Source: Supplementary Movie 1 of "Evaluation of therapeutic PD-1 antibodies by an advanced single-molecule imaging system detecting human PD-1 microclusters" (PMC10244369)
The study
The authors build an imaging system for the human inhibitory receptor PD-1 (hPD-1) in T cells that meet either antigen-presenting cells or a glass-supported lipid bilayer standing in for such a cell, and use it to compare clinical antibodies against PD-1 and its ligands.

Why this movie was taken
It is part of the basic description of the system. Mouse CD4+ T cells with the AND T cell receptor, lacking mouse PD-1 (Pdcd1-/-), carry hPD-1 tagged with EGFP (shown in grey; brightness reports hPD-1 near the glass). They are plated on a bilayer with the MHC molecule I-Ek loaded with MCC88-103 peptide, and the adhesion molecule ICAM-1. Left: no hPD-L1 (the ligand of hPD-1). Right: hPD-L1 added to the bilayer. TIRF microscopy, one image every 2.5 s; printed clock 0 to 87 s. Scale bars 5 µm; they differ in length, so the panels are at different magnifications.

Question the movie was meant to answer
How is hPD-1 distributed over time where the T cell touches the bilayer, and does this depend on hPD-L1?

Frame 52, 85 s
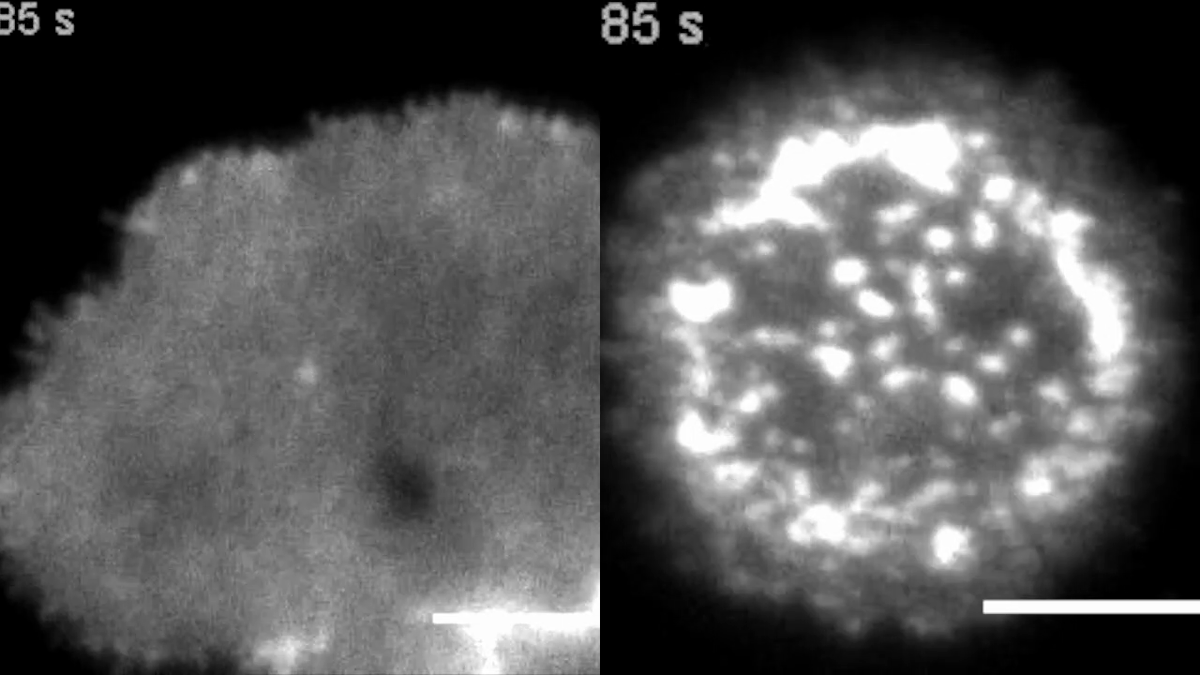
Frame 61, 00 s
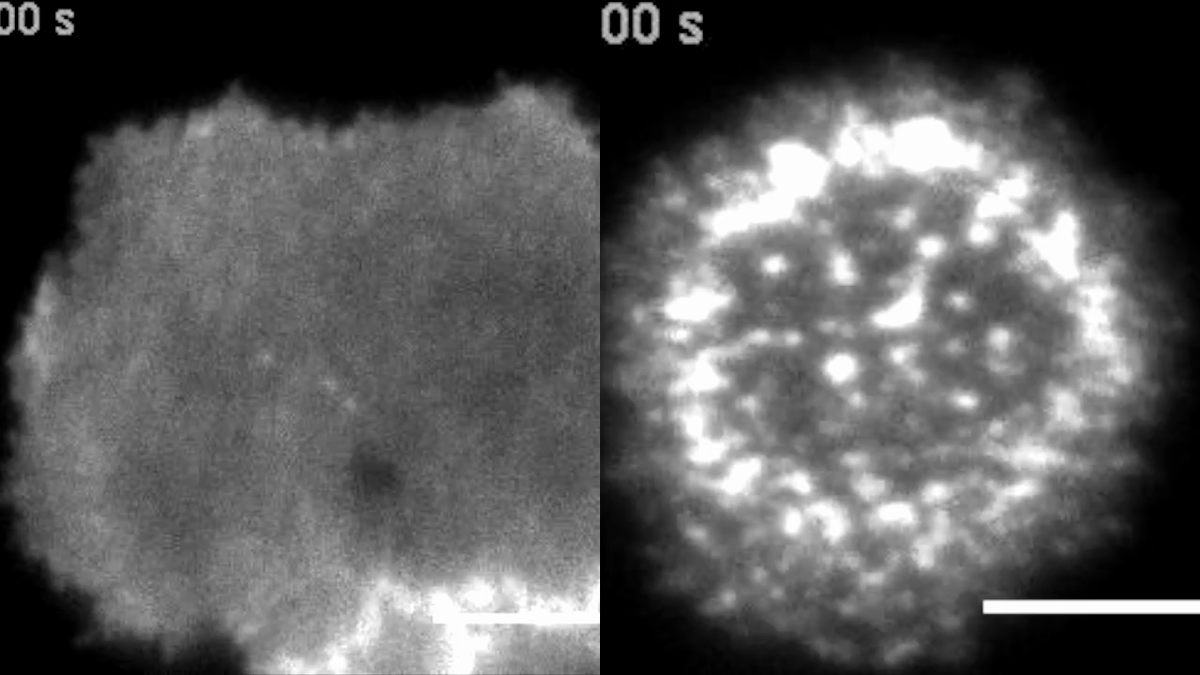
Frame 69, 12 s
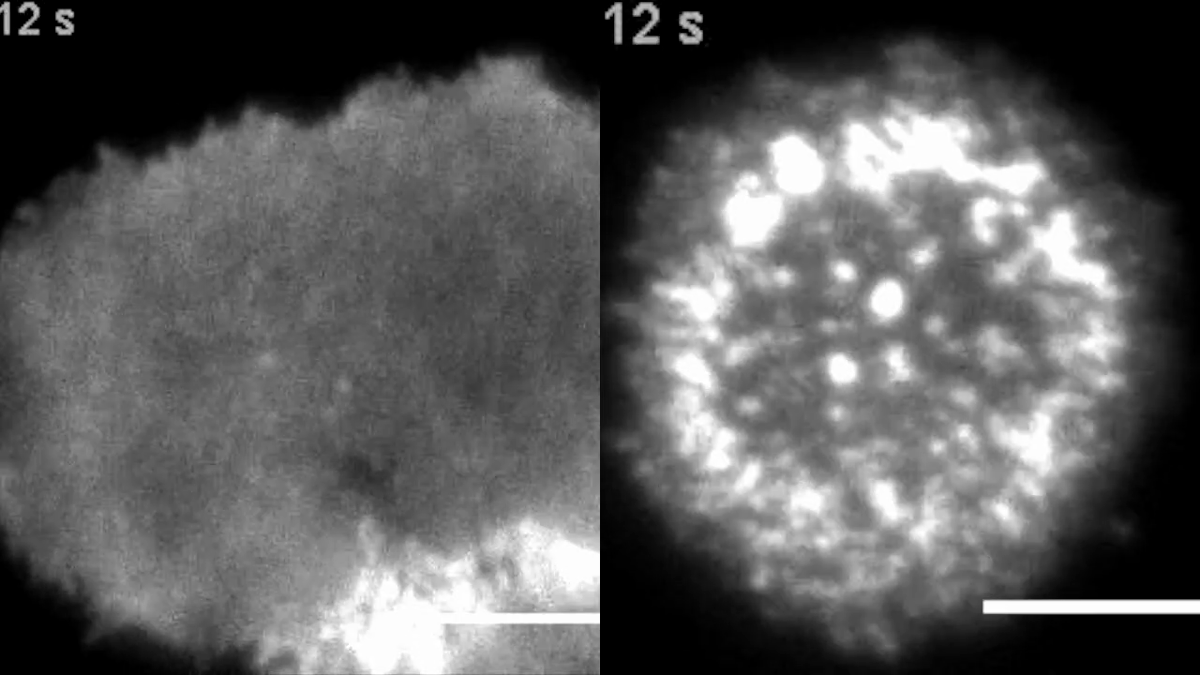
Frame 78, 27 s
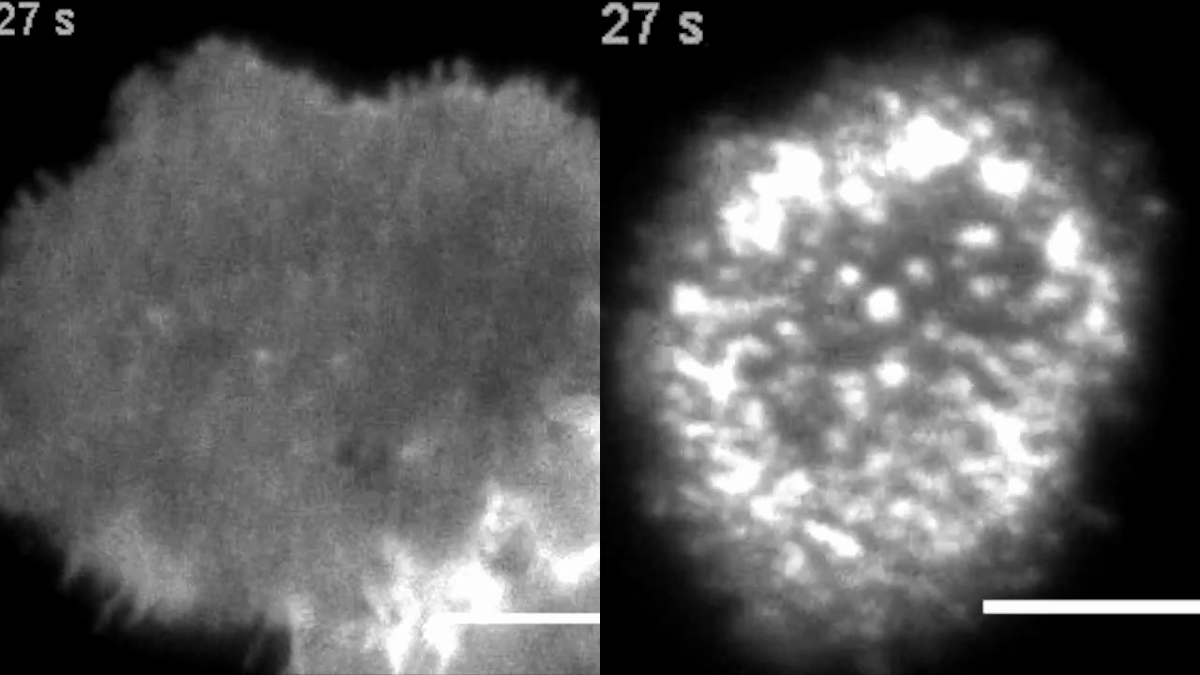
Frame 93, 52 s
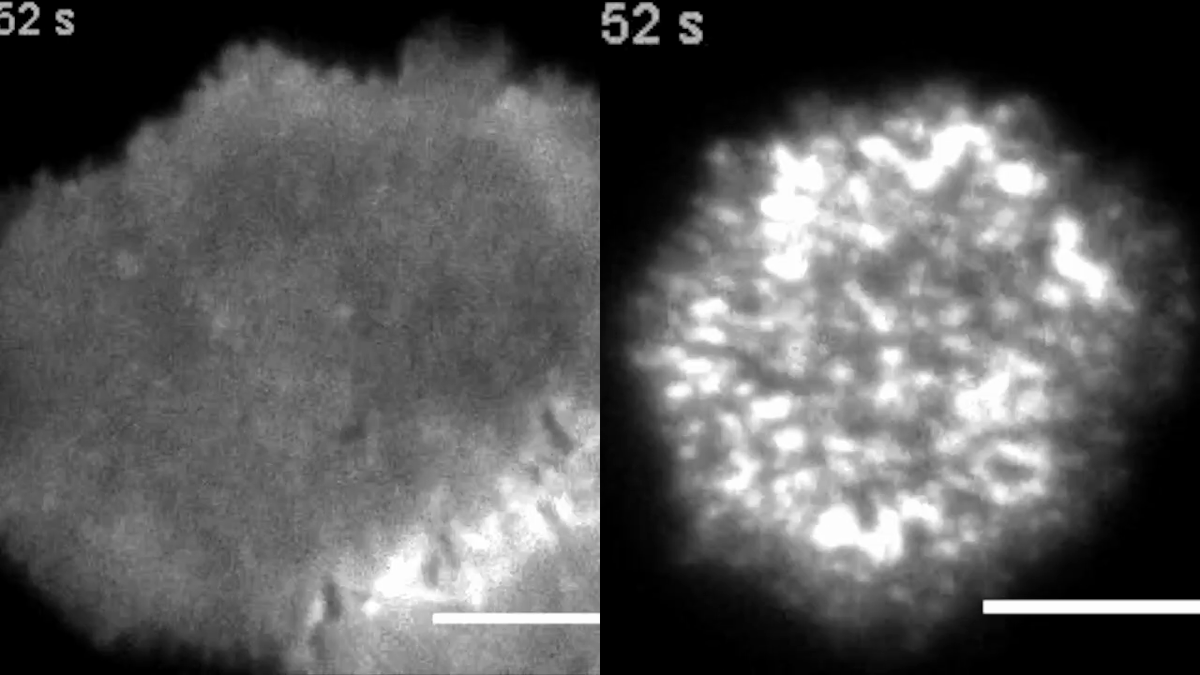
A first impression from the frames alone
HPD-1 may be enriched at the T cell-T cell border by ligand on the neighbour, not only by membrane overlap. Seen: a thin bright seam forms where the two cells meet (frames 9-20) and mostly fades by about frame 45. It returns as a broad, ragged, near-saturated zone (about frames 55-109), then varies between seam and patches to the end. It is much brighter than either cell's nearly even hPD-1. The notes call it overlap. However, in TIRF the upper of two stacked membranes lies farther from the glass, so simple stacking should add less than a second full membrane signal. Established: activated T cells can express PD-L1, and human PD-1 can bind mouse PD-L1. Inference: mouse PD-L1 on each T cell may capture hPD-1 in trans. The 'no hPD-L1' condition would then lack ligand on the bilayer but not on neighbouring cells. Folded, ruffled or upright membrane, and display saturation, remain serious alternatives.

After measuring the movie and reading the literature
Bright T cell border: probably stacked membrane
Where two T cells touch on a surface with no added PD-L1, the tagged PD-1 signal roughly doubles in the one border filmed, which piled-up or folded membrane can probably explain, although no test in this movie proves the cause.

The deciding tests were not done and cannot be run here: no membrane marker, no PD-L1/PD-L2-deficient T cells, no unclipped images. What is seen is one bright border in one movie; its cause is inferred.

The border is real. A thin seam forms as the T cells meet, nearly leaves the view around frames 40-45, returns as a broad ragged zone and then shrinks.

The first reader argued that stacking must add less than one extra membrane's signal, so a brighter border hints at binding. That premise is not safe. By inference, overlapping thin lamellae hold three or more membranes, and upright walls and folds add more. In numbers, the early seam is 0.62-0.89 of its local flanks' sum and about 0.75-1.00 of the two cell interiors' sum. It reaches two contacts without clearly passing them. The late zone has a median of 0.87-1.00 of the sum. Against this reading, 29-49% of its area in frames 60-109 is above the sum and up to 5-6 square micrometres are clipped, so the true excess is unknown.

Comparisons inside the movie support geometry only in part. The neighbouring mass has patches at twice its median before the main cell touches it, an edge arc reaches 1.4-1.5x and free ruffles 1.5-1.8x. All are weaker than the border, and the neighbour may be two cells. The border's pattern is as persistent as that of the ligand-driven clusters on the right, or more so, and its late fading accompanies partial loss of contact. Time behaviour therefore does not decide.

The most useful outside evidence is Fig. 5c: with pembrolizumab, hPD-1 is bright at two T-T borders in one image, and TCR-beta is raised there. A ligand specific to PD-1 would not predict this; extra membrane or general receptor build-up would. By eye hPD-1 stands out more than TCR-beta, and it is confocal, in a hybridoma.

Trans binding is possible: human PD-1 binds mouse PD-L1 at low-micromolar affinity. I found no test of T cell PD-L1 in what I read of the source; Figs 2 and 7 were not opened. Fig. 1a shows this border without comment in the passages read. The nearest opened paper is PMC11217499, on topography mimicking clustering.

Conclusion: observation confirmed for one border; cause undecided, with stacked or folded membrane most likely (about 75%) and a material trans-ligand contribution at about 12%.

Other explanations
(1) Mouse PD-L1/PD-L2 on the neighbour captures hPD-1 in trans, as a material contributor: about 12%, untested. FOR: human PD-1 binds mouse PD-L1, KD 3.2 uM against 11.9 uM for human PD-L1; T cells were pre-stimulated; activated T cells can express PD-L1; the late excess over the sum. AGAINST: Fig. 5c seams under an antibody that blocks hPD-1 clustering (that it also blocks mouse ligand is inferred). With DC-1 lacking hPD-L1, hPD-1 at 1 pictured interface is not enriched (Fig. 1e), but mouse PD-L1 on DC-1 is not given. No PD-L1 staining of these T cells was found. (2) General receptor or membrane build-up at adhesive T-T contacts, not PD-1-specific: about 10%; TCR-beta in Fig. 5c fits this as well as geometry. (3) Pure display artefact: about 3%; clipping hides the peak but the seam at frames 9-20 is almost unclipped. (4) A brighter neighbour alone: not enough, since its interior is 105-127 after frame 70 against 200-255 at the border.

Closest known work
Nearest: PMC11217499 (opened): uneven membrane topography makes evenly spread membrane proteins look clustered and needs a membrane marker; same principle, but single-molecule localisation in other cells. What is left: only that one TIRF T-T border may be an instance, which is not new biology. PMC9561169 (opened): PD-L1 on CAR T cells concentrates at contacts with T cells bearing an antibody-derived PD-L1 receptor; same trans logic, but a synthetic receptor and the ligand imaged. PMC7788105 (opened): human PD-1 binds mouse PD-L1; no T-T imaging. PMC8121797 (opened): same group's mouse PD-1 microclusters with a no-ligand control; T-T borders not discussed in the passages read. PMC8168839 (search result only): PD-L1 on activated T cells.

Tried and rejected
Frame correlation: at 40 s lag border 0.54-0.55, right-hand clusters 0.51 and 0.32. If anything the border is as persistent as ligand clusters, which goes against a purely fleeting pile-up; it mixes coarse shape with texture, so it does not separate the rivals. Fading of excess after frame 90: dropped as evidence against capture, because contact is partly lost and clipping hides the peak; the right-hand mean (129-143) is not an enrichment measure. Main-cell depletion: 105 to 97 and back, uninformative. Left-lobe junction: may be the same cell, not used. Excess values at frames 6-7: reference window not covered, dropped. Searches for PD-1 enrichment at T-T contacts gave no direct match.

